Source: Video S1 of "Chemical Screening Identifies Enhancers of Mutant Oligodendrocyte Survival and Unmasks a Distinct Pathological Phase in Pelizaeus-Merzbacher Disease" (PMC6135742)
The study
The authors make oligodendrocyte progenitor cells (OPCs) from induced pluripotent stem cells of jimpy mice, which carry a Plp1 point mutation and model severe Pelizaeus-Merzbacher disease, an X-linked disorder of central nervous system myelin, and from wild-type littermates. They compare the two genotypes as the OPCs are switched to oligodendrocyte differentiation medium (with thyroid hormone and other factors; the standard assay lasts 3 days).

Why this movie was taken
It is a live time-lapse accompanying counts made on fixed, stained cultures at set times. The frames are greyscale transmitted light, apparently phase contrast, with no fluorescent marker, so cell types are not labelled. Two fields are shown side by side. They are presumably wild-type and jimpy cultures, but the frames shown carry no labels and the text does not say which side is which. The two sides differ in contrast and background. No clock or scale bar is visible; frame interval, total duration and scale are not given. Many frames are repeats (about 231 distinct of 1382).

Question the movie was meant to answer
How do the cells in each culture change in number, shape and condition over time after differentiation is induced, and do the two fields differ?

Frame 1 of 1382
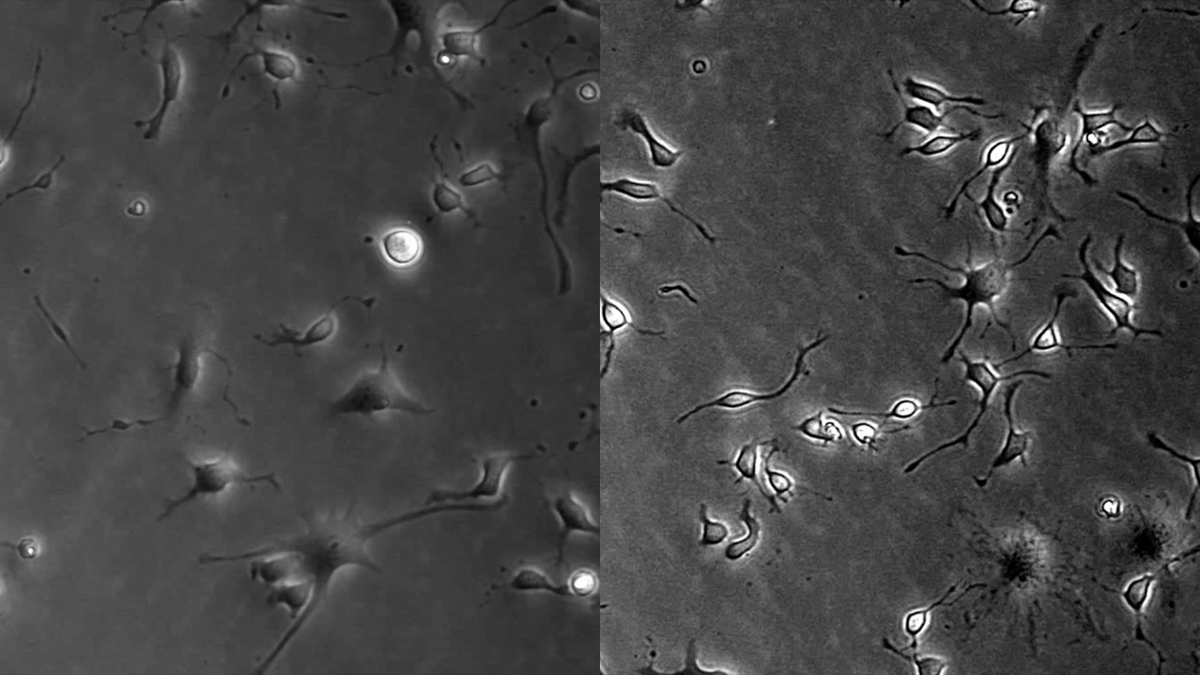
These cultures are built from oligodendrocyte progenitors, which crawl and divide while mitogens hold them immature. Thyroid hormone and the rest of the differentiation medium normally push them out of the cell cycle. They then extend branched arbors, switch on myelin genes including Plp1, and spread membrane sheets even without axons. PLP is made in the endoplasmic reticulum, and in jimpy mice the mutant protein is known to misfold, and oligodendrocytes die as they mature. Because Plp1 rises with differentiation, the test is whether jimpy progenitors start out normally and fail later.

At this point most cells in both fields still look progenitor-like, with compact bodies and two to four sparsely branched processes, some ending in swollen, growth-cone-like tips. A few larger, flatter cells, including two with radial fringes low in the right field, could be early-spreading oligodendrocytes or astrocyte-like contaminants; without a marker I can't say which. The large, rounded, refractile cell in the left field may be dividing or dying, while the small bright bodies in both fields are probably dead cells or fragments.

The right field begins with more small progenitors, partly clustered, so later counts need judging against each field's own start. Neither side can yet be assigned a genotype.

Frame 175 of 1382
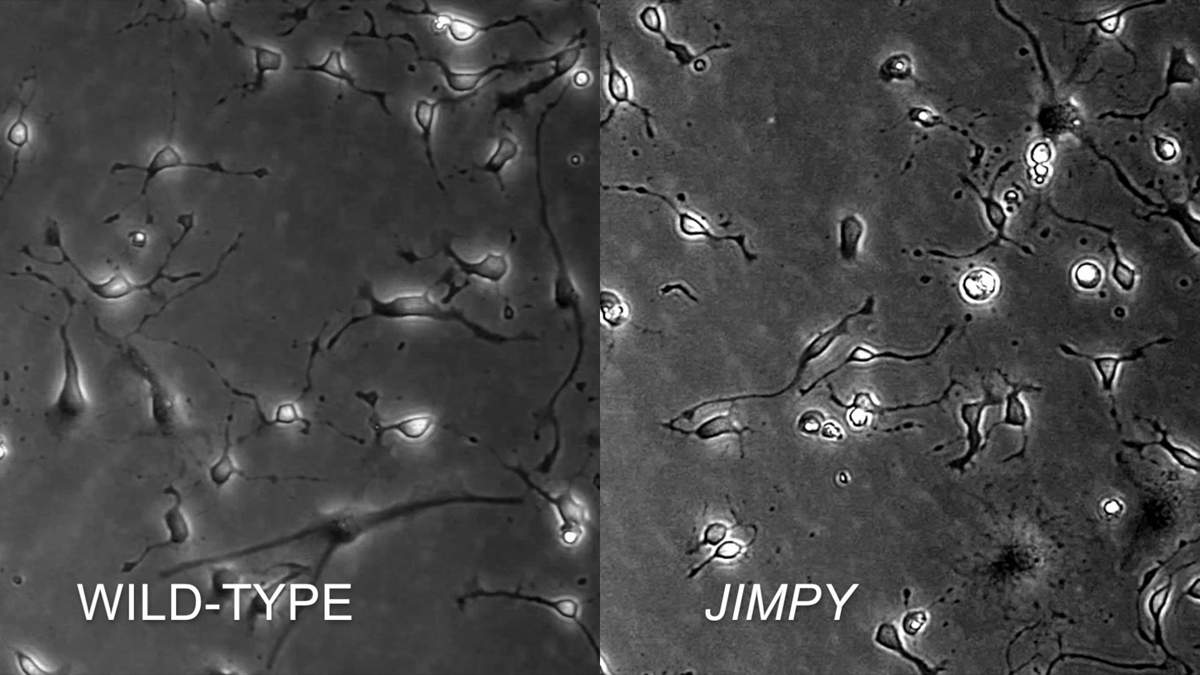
The jimpy culture begins losing cells while the wild-type one divides and branches; the labels now identify the left field as wild-type and the right as jimpy. In jimpy, a large multipolar cell draws in its processes around frame 61 and becomes a smooth sphere. Two process-bearing bodies then lie side by side, so it probably divides, but a granular, vacuolated mass soon takes their place and rounds up. An elongated neighbour becomes a smooth refractile sphere while its processes break into beads, and another blebbed corpse appears beside the big dark-bodied cell. Rounding with beaded processes fits apoptosis, probably from misfolded PLP overloading the endoplasmic reticulum, but no stress or death marker shows that here. Death so soon after a probable division suggests that loss is not limited to cells long out of the cycle. Many jimpy neighbours still extend processes, so the failure is cell by cell.

At least three wild-type cells divide. The bright sphere from the start gives way to two bipolar cells by frame 7; a lower-left cell rounds and splits into a bright doublet near frame 31; and another doublet becomes two elongated cells near the upper edge around frame 130. Wild-type cells also carry longer, finer branches, consistent with early differentiation, so cycling and branching overlap.

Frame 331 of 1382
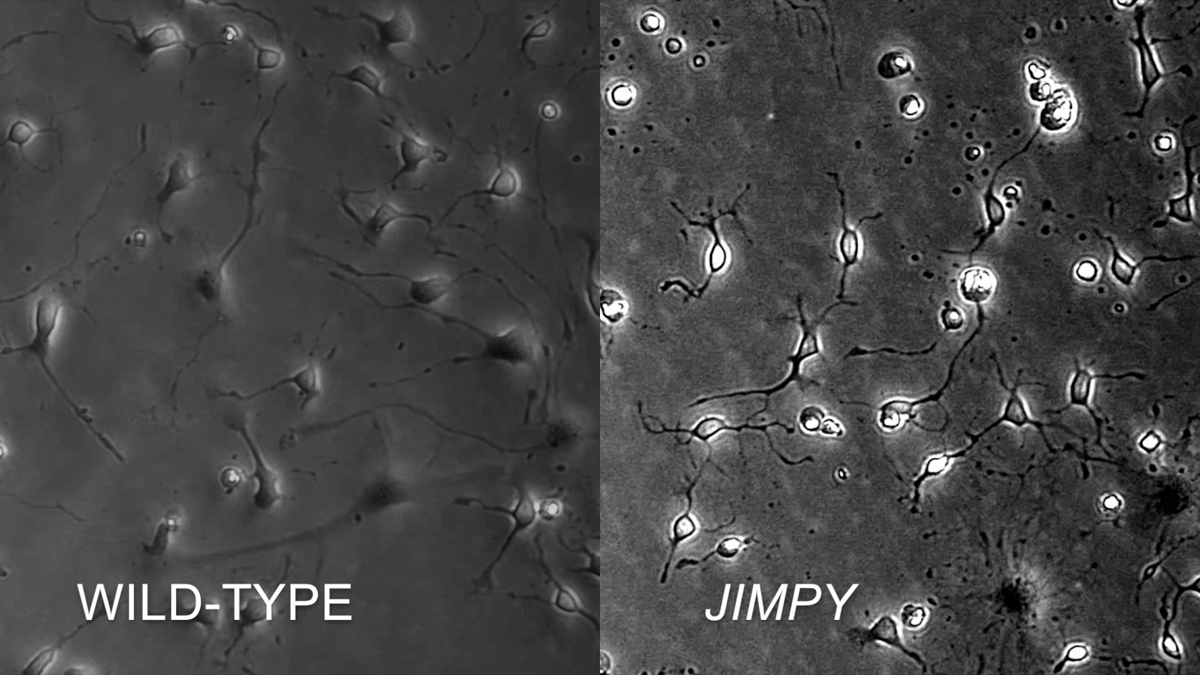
Death in the jimpy culture spreads to more cells while survivors keep differentiating. The large dark-bodied jimpy cell holds its thick processes for over half the interval, then collapses abruptly into a cluster of refractile blebs that later compacts. A smaller bipolar cell crawls up beside the older granular corpse and rounds up, leaving its long process stranded. Near the upper left edge, other process-bearing cells end as bare spheres. Late, fast collapse fits apoptosis once stress passes a threshold, but the large cell's identity is unknown, so mutant PLP need not explain its death.

Other jimpy cells grow new arbors, including one that began as a bare body and now has processes at both ends, so process outgrowth itself is not blocked. The fringed, flat cell also persists.

Wild-type loses cells too, though fewer. Near the lower left, a small branched cell shrinks to a refractile bead around frame 247, leaving its processes behind, and a neighbour condenses the same way by about frame 283. Background death of this kind is usual when mitogens are withdrawn, so not every jimpy corpse need reflect the mutation. Most other wild-type cells remain motile, with long, fine processes; movement across the field edges prevents a firm count.

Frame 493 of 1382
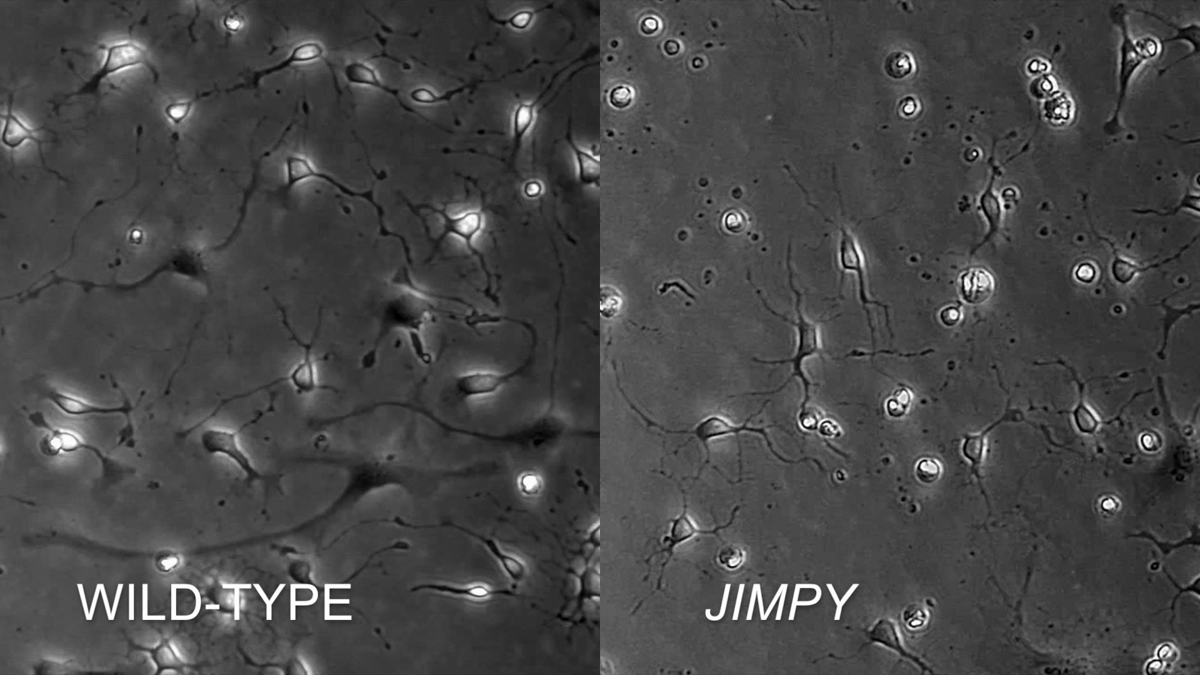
Jimpy cells now die after building arbors, so outgrowth does not protect them. A well-branched jimpy cell pulls its processes in over the first half of the interval and becomes a small refractile sphere, next to a process fragment it had already shed. The bipolar cell and a small process-bearing cell below also round into spheres. The fringed, flat cell, persistent until now, loses its dark centre and leaves only faint traces, through death, detachment or migration. This timing fits toxicity that rises with maturation, though no marker shows PLP or stress. Several survivors still grow long, fine branches.

Wild-type replaces its losses by division. A cell at the lower right rounds around frame 361 and becomes two cells that stay joined by a process until about 391; one at the left rounds at 391 and is a spread pair by 397. A third, larger cell rounds by 415 but stays a smooth sphere until 481, far longer than the others, then becomes ragged and respreads as one flat, dark-bodied cell. I see no second daughter, so delayed or failed mitosis is a reasonable guess. Another wild-type cell stays nearly in place while its arbor multiplies, as expected of a progenitor becoming an oligodendrocyte.

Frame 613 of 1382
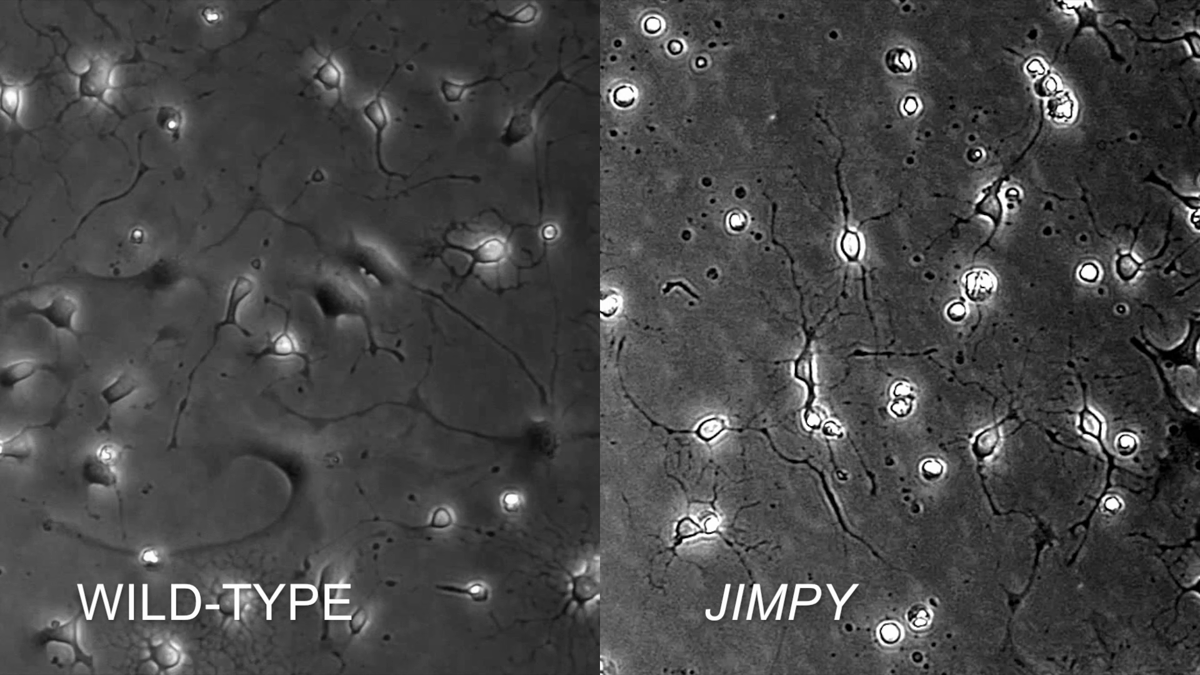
Wild-type progenitors are now splitting into cells that keep crawling and cells that settle and elaborate. One settled cell barely moves while its processes become a crown of short, curling, repeatedly branched twigs. Near the lower edge, another sits in a fine, lacy mesh. This complexity suggests premyelinating oligodendrocytes, probably through continued actin-driven branching, although without a marker I cannot call the mesh myelin membrane. A bipolar neighbour instead crawls up beside the large dark-bodied cell, with a long process stretched behind it.

In jimpy, a process-bearing cell at the lower edge becomes a bare refractile sphere around mid-interval, again a fast collapse. Most older corpses stay, as expected without microglia to clear them. One corpse ends against a living multipolar cell, perhaps dragged by its processes. Several survivors keep or lengthen their arbors, though the image's higher contrast exaggerates this. None shows the wild-type crown, so jimpy cells may be dying or stalling before that stage.

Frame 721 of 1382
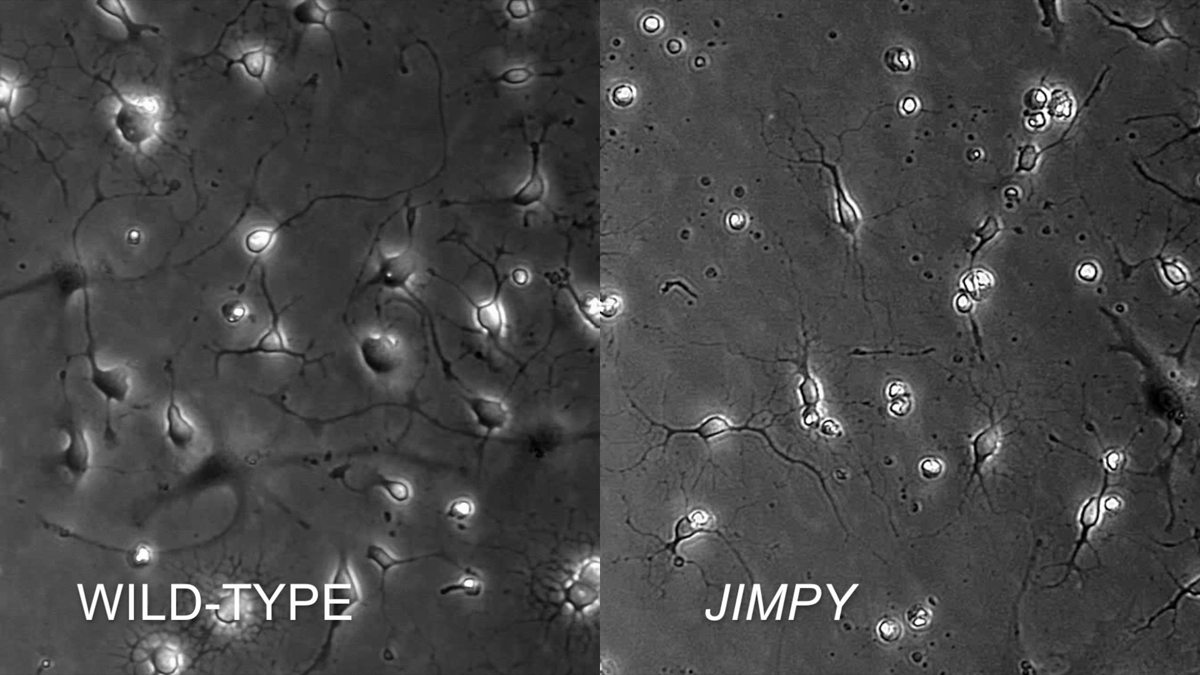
Cell loss in jimpy pauses over this interval: its refractile corpses stay almost constant in number and no process-bearing cell clearly collapses. Survivors use the time to elaborate. One central cell now carries a fine radial arbor, and another adds side branches along a long process. This weakens my idea that jimpy cells stall at simple arbors; the surviving ones may have accumulated less mutant PLP, or differentiated later, but nothing here measures either. Around frame 655 one multipolar jimpy cell shortens its processes and becomes a compact doublet, then two small, slender cells lie nearly end to end in its place. This favours division, although no mitotic sphere was caught, and would mean that some mutant cells are still progenitors.

In wild-type, the crowned cell I called settled has not committed to that form. It draws in its curling twigs, makes thicker, looped branches, then shifts position with a sparser, longer arbor, so this branching is reversible. The large dark-bodied pair also keeps crawling and repolarising, and more compact cells occupy the centre, probably mostly by migration. The densely branched cells at the lower edge stay put, making them the better candidates for stable, premyelinating oligodendrocytes.

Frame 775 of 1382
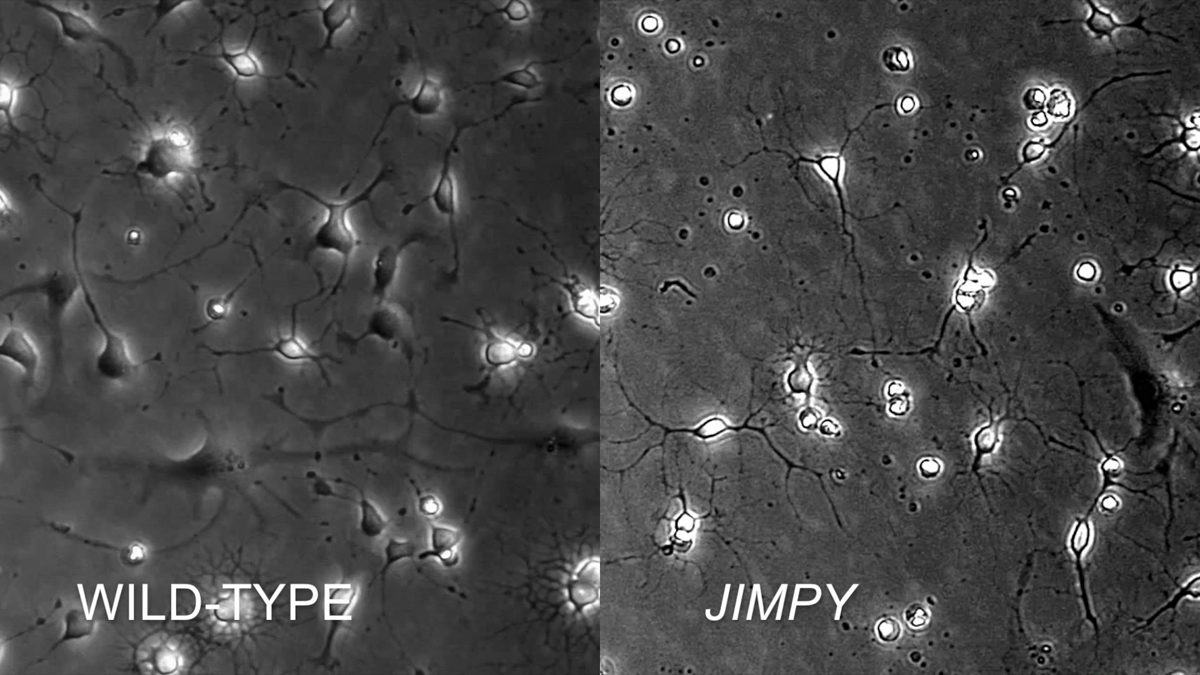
A wild-type progenitor-like cell divides, so even after long exposure to differentiation medium some cells have not left the cycle. As two large, dark-bodied cells crawl together, the upper one rapidly becomes a smooth bright sphere, as cells do when they loosen adhesion and stiffen their cortex for mitosis. The sphere then gives way to two small, flattening cells lying one above the other, with no corpse left. The daughters' fate is unknown. The lower cell extends a thick, forking leading process and moves up past the sphere. Nearby, a bipolar cell slides its body along its own long process, probably migrating by somal translocation.

Jimpy survivors keep elaborating, with no clear new death. One central cell gains a crown of short twigs, so that form is not exclusive to wild-type. One of the slender cells moves onto a corpse cluster, where living processes now radiate outward; if the pair arose by division, this movement separates them.

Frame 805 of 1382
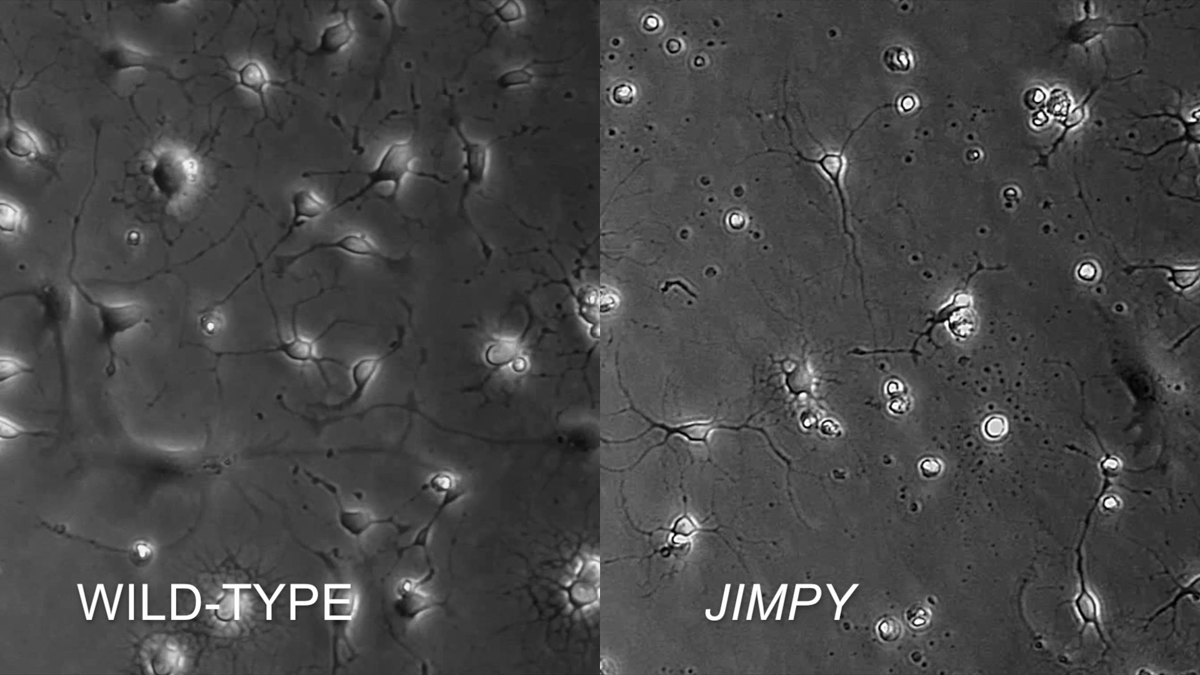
Death resumes in jimpy after the lull, again taking a cell that had already elaborated. The finely branched cell right of centre keeps its bright body and a thinning arbor until late, then abruptly becomes a bare sphere ringed by scattered particles, as if its processes had fragmented around it. This supports maturation-linked toxicity and weakens my suggestion that elaborate survivors had escaped it, though no marker ties the death to mutant PLP. Other jimpy cells stay healthy-looking: the lower-right bipolar cell slides its body down its leading process, stretching a trailing one behind, so motility persists beside death.

In wild-type, the two apparent daughters separate as motile, process-bearing cells. The upper sends a leading process upward and crawls in among its neighbours, where its identity becomes uncertain; the lower elongates and moves away. Both outlasted the division, which favours continued progenitor behaviour. The large crowned cell above stays put while its processes become a shorter, denser fringe, probably local spreading before differentiation.

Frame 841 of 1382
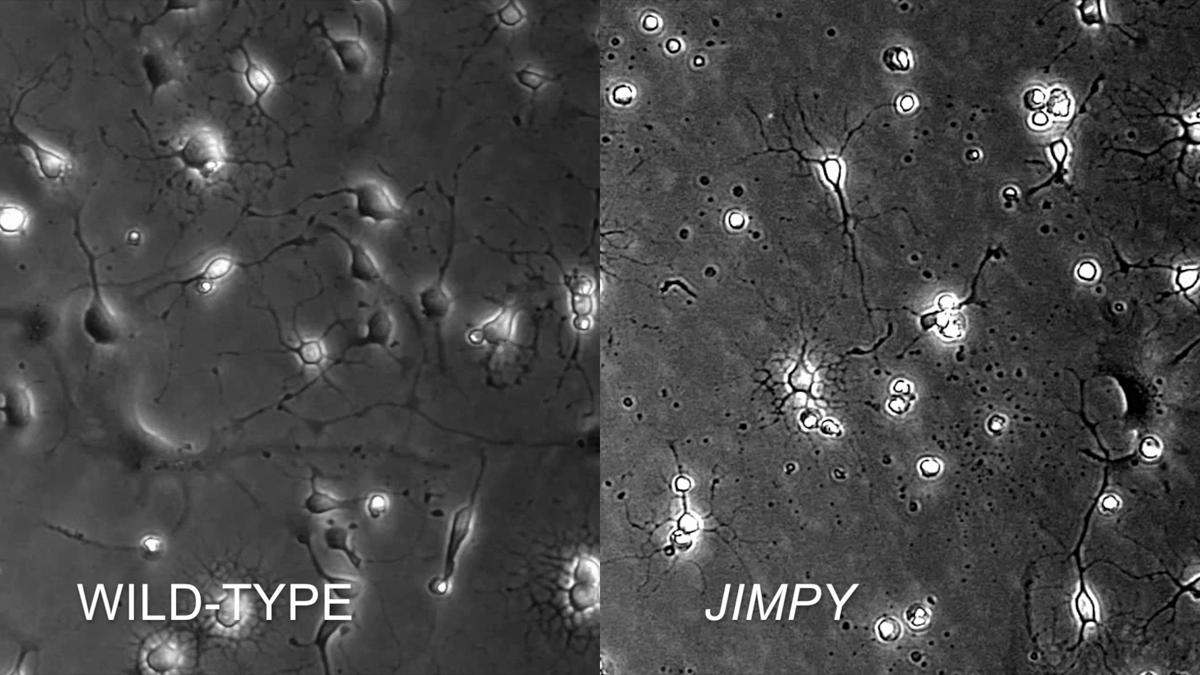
Jimpy loses another elaborated cell, again fitting maturation-linked death. The long-armed cell in the left part of its field withdraws its arbor, becomes a small star by mid-interval and then a bare refractile sphere. The sphere ends against the multipolar cell below, probably drawn in by its processes. This death starts with staged retraction, unlike the earlier abrupt collapse, though no marker ties it to mutant PLP. The previous large corpse suddenly shrinks to a small remnant, perhaps by lysis or partial detachment. The crowned and finely branched cells nearby survive.

Wild-type cells mostly migrate and repolarise. One slides along its leading process to a refractile corpse, which then shifts with it; another swaps leading processes and briefly meets an elongated neighbour's process, with little net travel. The radially branched cell between them stays anchored. The upper crowned cell reopens its fringe and shifts, so that compact state was reversible too. Near the right edge, another spreads a lacy mesh, possibly early membrane. A left-edge cell is now a bright sphere; mitosis and death remain possible.

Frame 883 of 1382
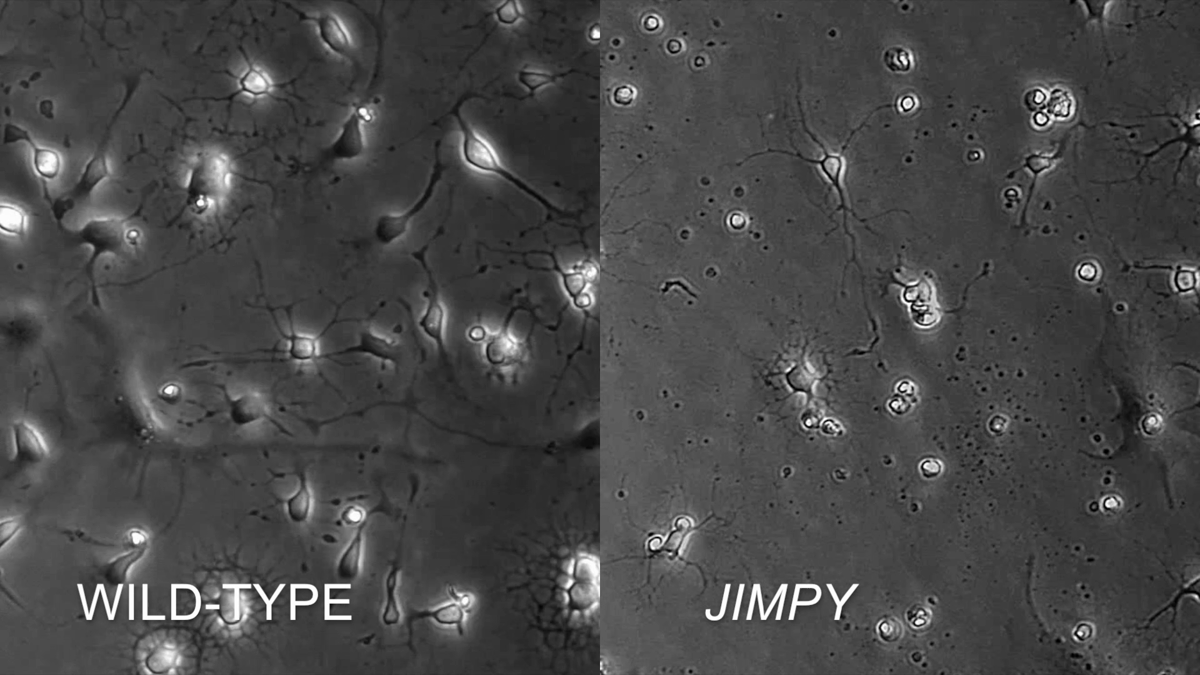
Elaborated cells now die in both cultures. In wild-type, a richly branched cell near the left edge keeps its arbor until about frame 871, then within one sampled step the arbor is reduced to scattered remnants and the body rounds on a short stalk. This looks like the abrupt jimpy collapses, so collapse after branching is not unique to the mutant; in wild-type it cannot be blamed on jimpy PLP. The left-edge sphere below it persists without dividing, making death more likely than mitosis.

In jimpy, the motile bipolar cell at the lower right dies. Its body rounds by about mid-interval while part of its long process remains behind, then shrinks to a small refractile sphere as the process disappears. Active translocation therefore gave no sign of lasting viability, though maturation stage and mutant PLP are not measured. The crowned and finely branched jimpy cells survive; their fainter arbors partly reflect reduced contrast. The central multipolar cell shifts with its attached corpses, supporting passive dragging.

Other wild-type cells continue crawling and repolarising. One apparently tows a corpse downward, then leaves it and moves on, so corpse contact need not mean engulfment. The anchored radial cell holds its place despite a neighbour pressing alongside.

